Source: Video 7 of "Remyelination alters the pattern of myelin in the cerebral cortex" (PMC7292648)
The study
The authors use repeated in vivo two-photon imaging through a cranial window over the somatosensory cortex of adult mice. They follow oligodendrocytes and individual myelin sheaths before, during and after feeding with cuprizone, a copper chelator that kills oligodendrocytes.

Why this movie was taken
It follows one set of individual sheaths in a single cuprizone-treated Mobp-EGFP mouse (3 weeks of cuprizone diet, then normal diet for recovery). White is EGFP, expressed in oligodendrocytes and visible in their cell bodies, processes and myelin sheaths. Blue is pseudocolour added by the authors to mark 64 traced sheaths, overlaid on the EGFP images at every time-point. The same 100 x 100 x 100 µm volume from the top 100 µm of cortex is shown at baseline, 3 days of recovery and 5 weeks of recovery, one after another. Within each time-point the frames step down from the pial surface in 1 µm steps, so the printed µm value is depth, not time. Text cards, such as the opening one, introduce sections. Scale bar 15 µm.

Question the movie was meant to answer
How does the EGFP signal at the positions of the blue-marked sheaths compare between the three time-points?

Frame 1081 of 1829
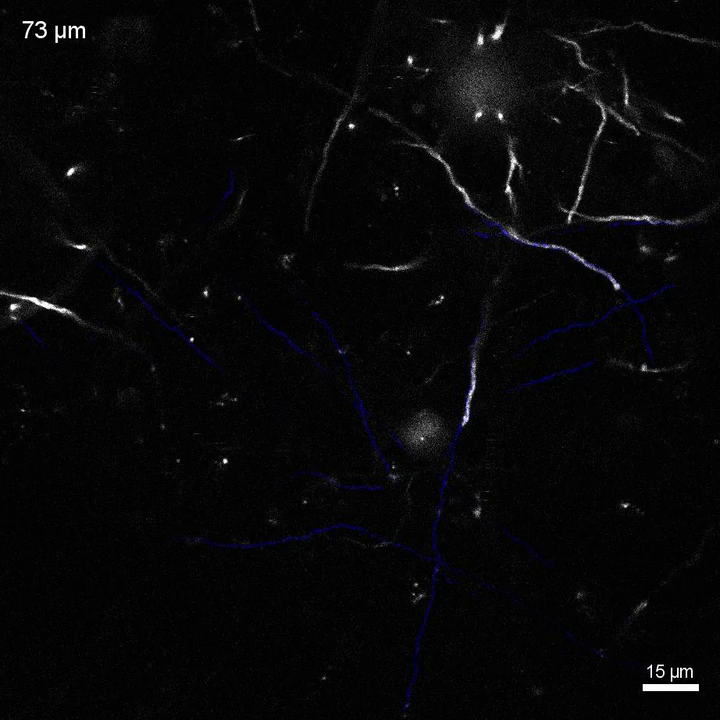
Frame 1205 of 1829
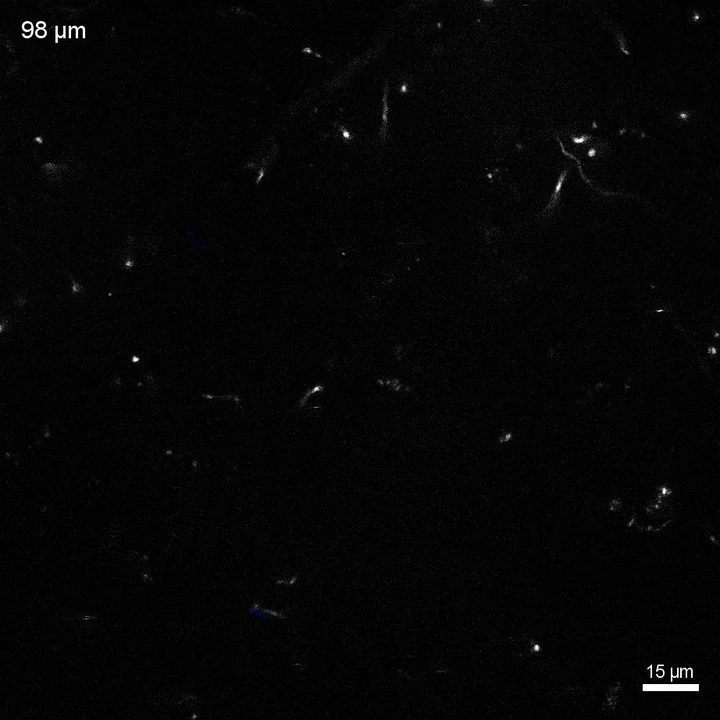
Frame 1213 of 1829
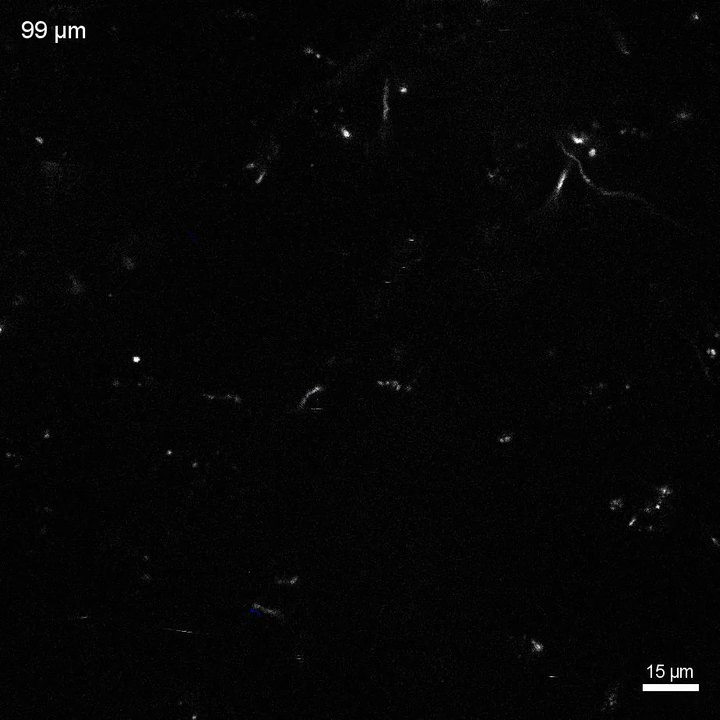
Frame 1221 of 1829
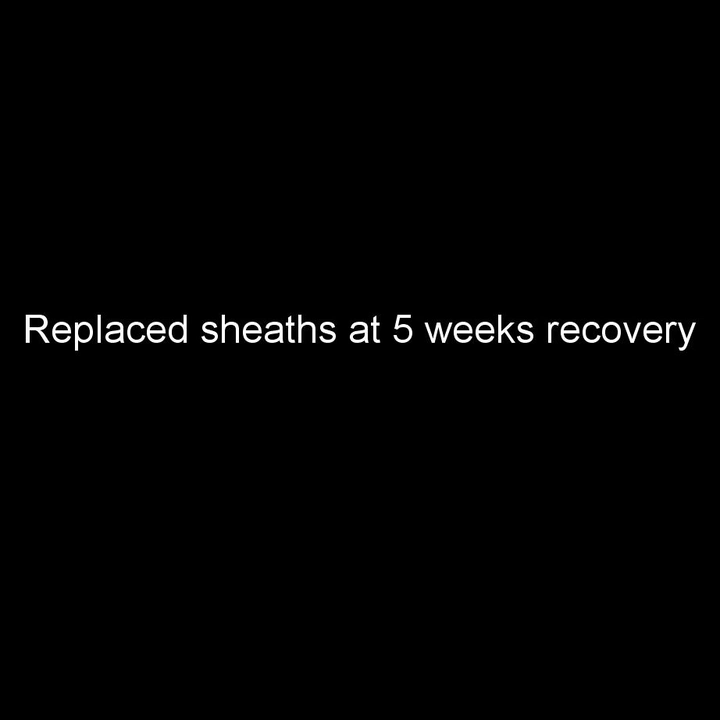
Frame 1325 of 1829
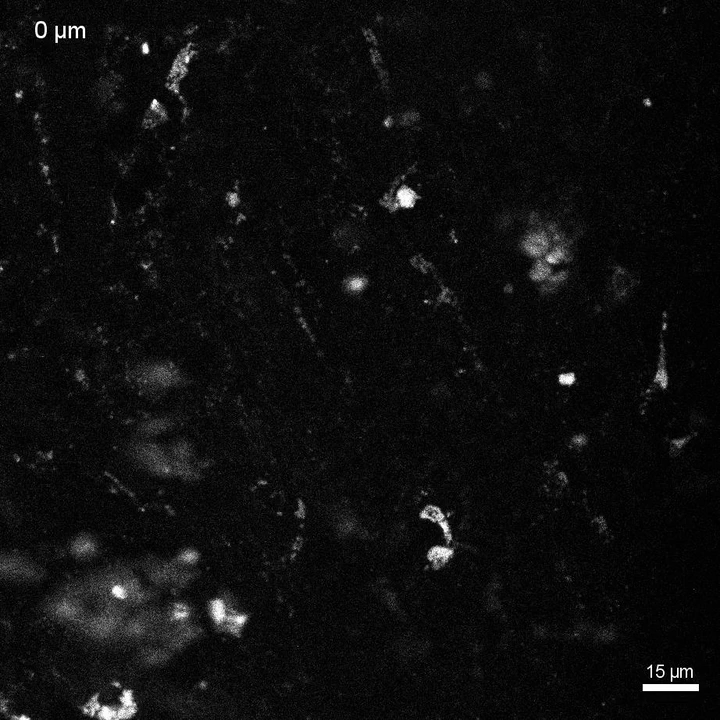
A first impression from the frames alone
A large, already myelinating new oligodendrocyte is present at peak demyelination and keeps its place while its soma shrinks. No soma lies here at baseline. At 3 days recovery a very large soma has radiating processes and smooth sheaths nearby, several of them on marked paths. At 5 weeks a soma of ordinary size sits in the same place. This cell must have differentiated during the diet or within 3 days of its withdrawal, so it matured while the toxin was killing older cells or almost at once afterwards. Soma shrinkage in new cortical oligodendrocytes is known from other work (notes cite PMC8072161). The less explained point is why this cell tolerated or escaped the toxin, and whether a single early cell sets the first wave of replacement.

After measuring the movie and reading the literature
A new myelin-making cell arrives early, then shrinks
Three days after the toxin is stopped, one newly visible, unusually large myelin-making cell is present among dying ones, and five weeks later a cell in the same place has a normal-sized body, which matches what the source paper and a follow-up from the same laboratory already describe for young cells.

Two tests are missing. Video 7 has no image of this cell during the diet, and nothing in it identifies the cell's precursor. Its birth date and any resistance to the toxin are therefore untested.

The first reader did see a real cell, one of one in this volume. At baseline the site is dark and the nearest of seven cell bodies is 54 µm away. At 3 days of recovery a bright cell with radiating processes fills it; at 5 weeks a cell body lies within 2.4 µm. Its area falls 2.1- to 2.9-fold at five of five thresholds, to the range of its neighbours. An old cell in the same 3-day stack has shrunk from 84 to 39 µm², so display gain is not the cause, although saturation makes the sizes approximate. At 3 days, signal on marked paths is concentrated near the new cell, 40% at 30-60 µm against 3% beyond 90 µm; paths were somewhat brighter there at baseline too, and I traced no sheath back to the cell.

In Videos 1 and 3, three of three large cells seen at 3 days are not visible at the last diet image and are small by 5 weeks. I chose them because they were large. The fall is uneven, and two dimmer cells in Video 1 do not start large: one grows from 81 to 172 µm² before shrinking and one rises from 31 to 71. In sham Video 2 only one of three new cells goes clearly from large to small, 131 to 28 µm², after being 51 when first detected. My own sham evidence is thus weak.

Published evidence is strong. The same laboratory followed 250 new cells: 1.6-fold larger than stable cells at 1 week, equal by 4 weeks, and 1.7-fold in untreated mice, so the large soma is innate. The source paper shows most loss after the diet ends, with replacement overlapping it, and Figure 5E reconstructs a cell that appeared at 3 days recovery. A later paper states the overlap outright.

So the dating between baseline and day 3 is right, and maturing while others die is already described. Tolerance is not shown: old cells keep dying after withdrawal, so a new cell needs no resistance, and in a longer diet many new cortical cells die. That one early cell sets the first wave is also untested.

Verdict: a confirmed but ordinary young oligodendrocyte, already known. Several source figures, listed above, were not viewed. Imaging this site every day or two through the diet's last week, with lineage tracing, would settle its birth date.

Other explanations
1. Old oligodendrocyte that swelled or moved: about 3%. Against: dark site at baseline, nearest of 7 baseline somas 54 µm away, and the old cell followed (C) shrank. Not excluded by lineage tracing.
2. Gain, focus or registration artefact producing the whole size change: about 2%. Against: 5 of 5 thresholds agree, small soma in the same stack, 2.4 µm displacement. Saturation may inflate the ratio.
3. Matured well before the diet ended and resisted the toxin: about 5%. Against: 0 of 3 comparable cells visible at 3 weeks of cuprizone and addition near zero on the diet (Figure 1I,K). For: a small number of new cells is plotted by week 3, and this cell has no image between baseline and day 3.
4. One early cell sets the first wave of replacement: untested and not given a probability. Signal near one cell is what its own territory predicts.

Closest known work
Nearest: PMC8072161 (opened). Same laboratory, Mobp-EGFP mice, 3-week cuprizone. Soma volume falls with age in 250 new cells; 1.6-fold larger than stable cells at 1 week, equal by 4 weeks; 1.7-fold in untreated controls, called innate. Dying cells shrink. What is left as new: nothing beyond one further example, seen at 3 days.
PMC7292648 (source, opened): early new cells and overlap with loss.
PMC12784134 (opened): says the source showed loss and formation overlapping in early recovery, with new cells formed after the diet stopped.
PMC11335270 (opened): lineage tracing in a longer diet; new cortical oligodendrocytes form but the diet killed many, which argues against general resistance.
PMC10977033 (on maturation and death mechanisms): could not be opened.

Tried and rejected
Template matching of the Video 7 volume into Video 1, to date the cell: best correlation 0.30, inconsistent positions. A fixed threshold of 235 found no somas in Video 1 at baseline, 1 week or 3 weeks of cuprizone, so it cannot show absence; absence there rests on the enlarged view in which dim old somas are visible. In Video 3 the threshold does find 5 old somas at 3 weeks and none at the new cell's place. The 5-week overlay as a measure of replacement was rejected for its offset. An earlier version of this report said the sham movie repeats the shrinkage cleanly; the numbers support only 1 of 3 sham cells, and this is narrowed.

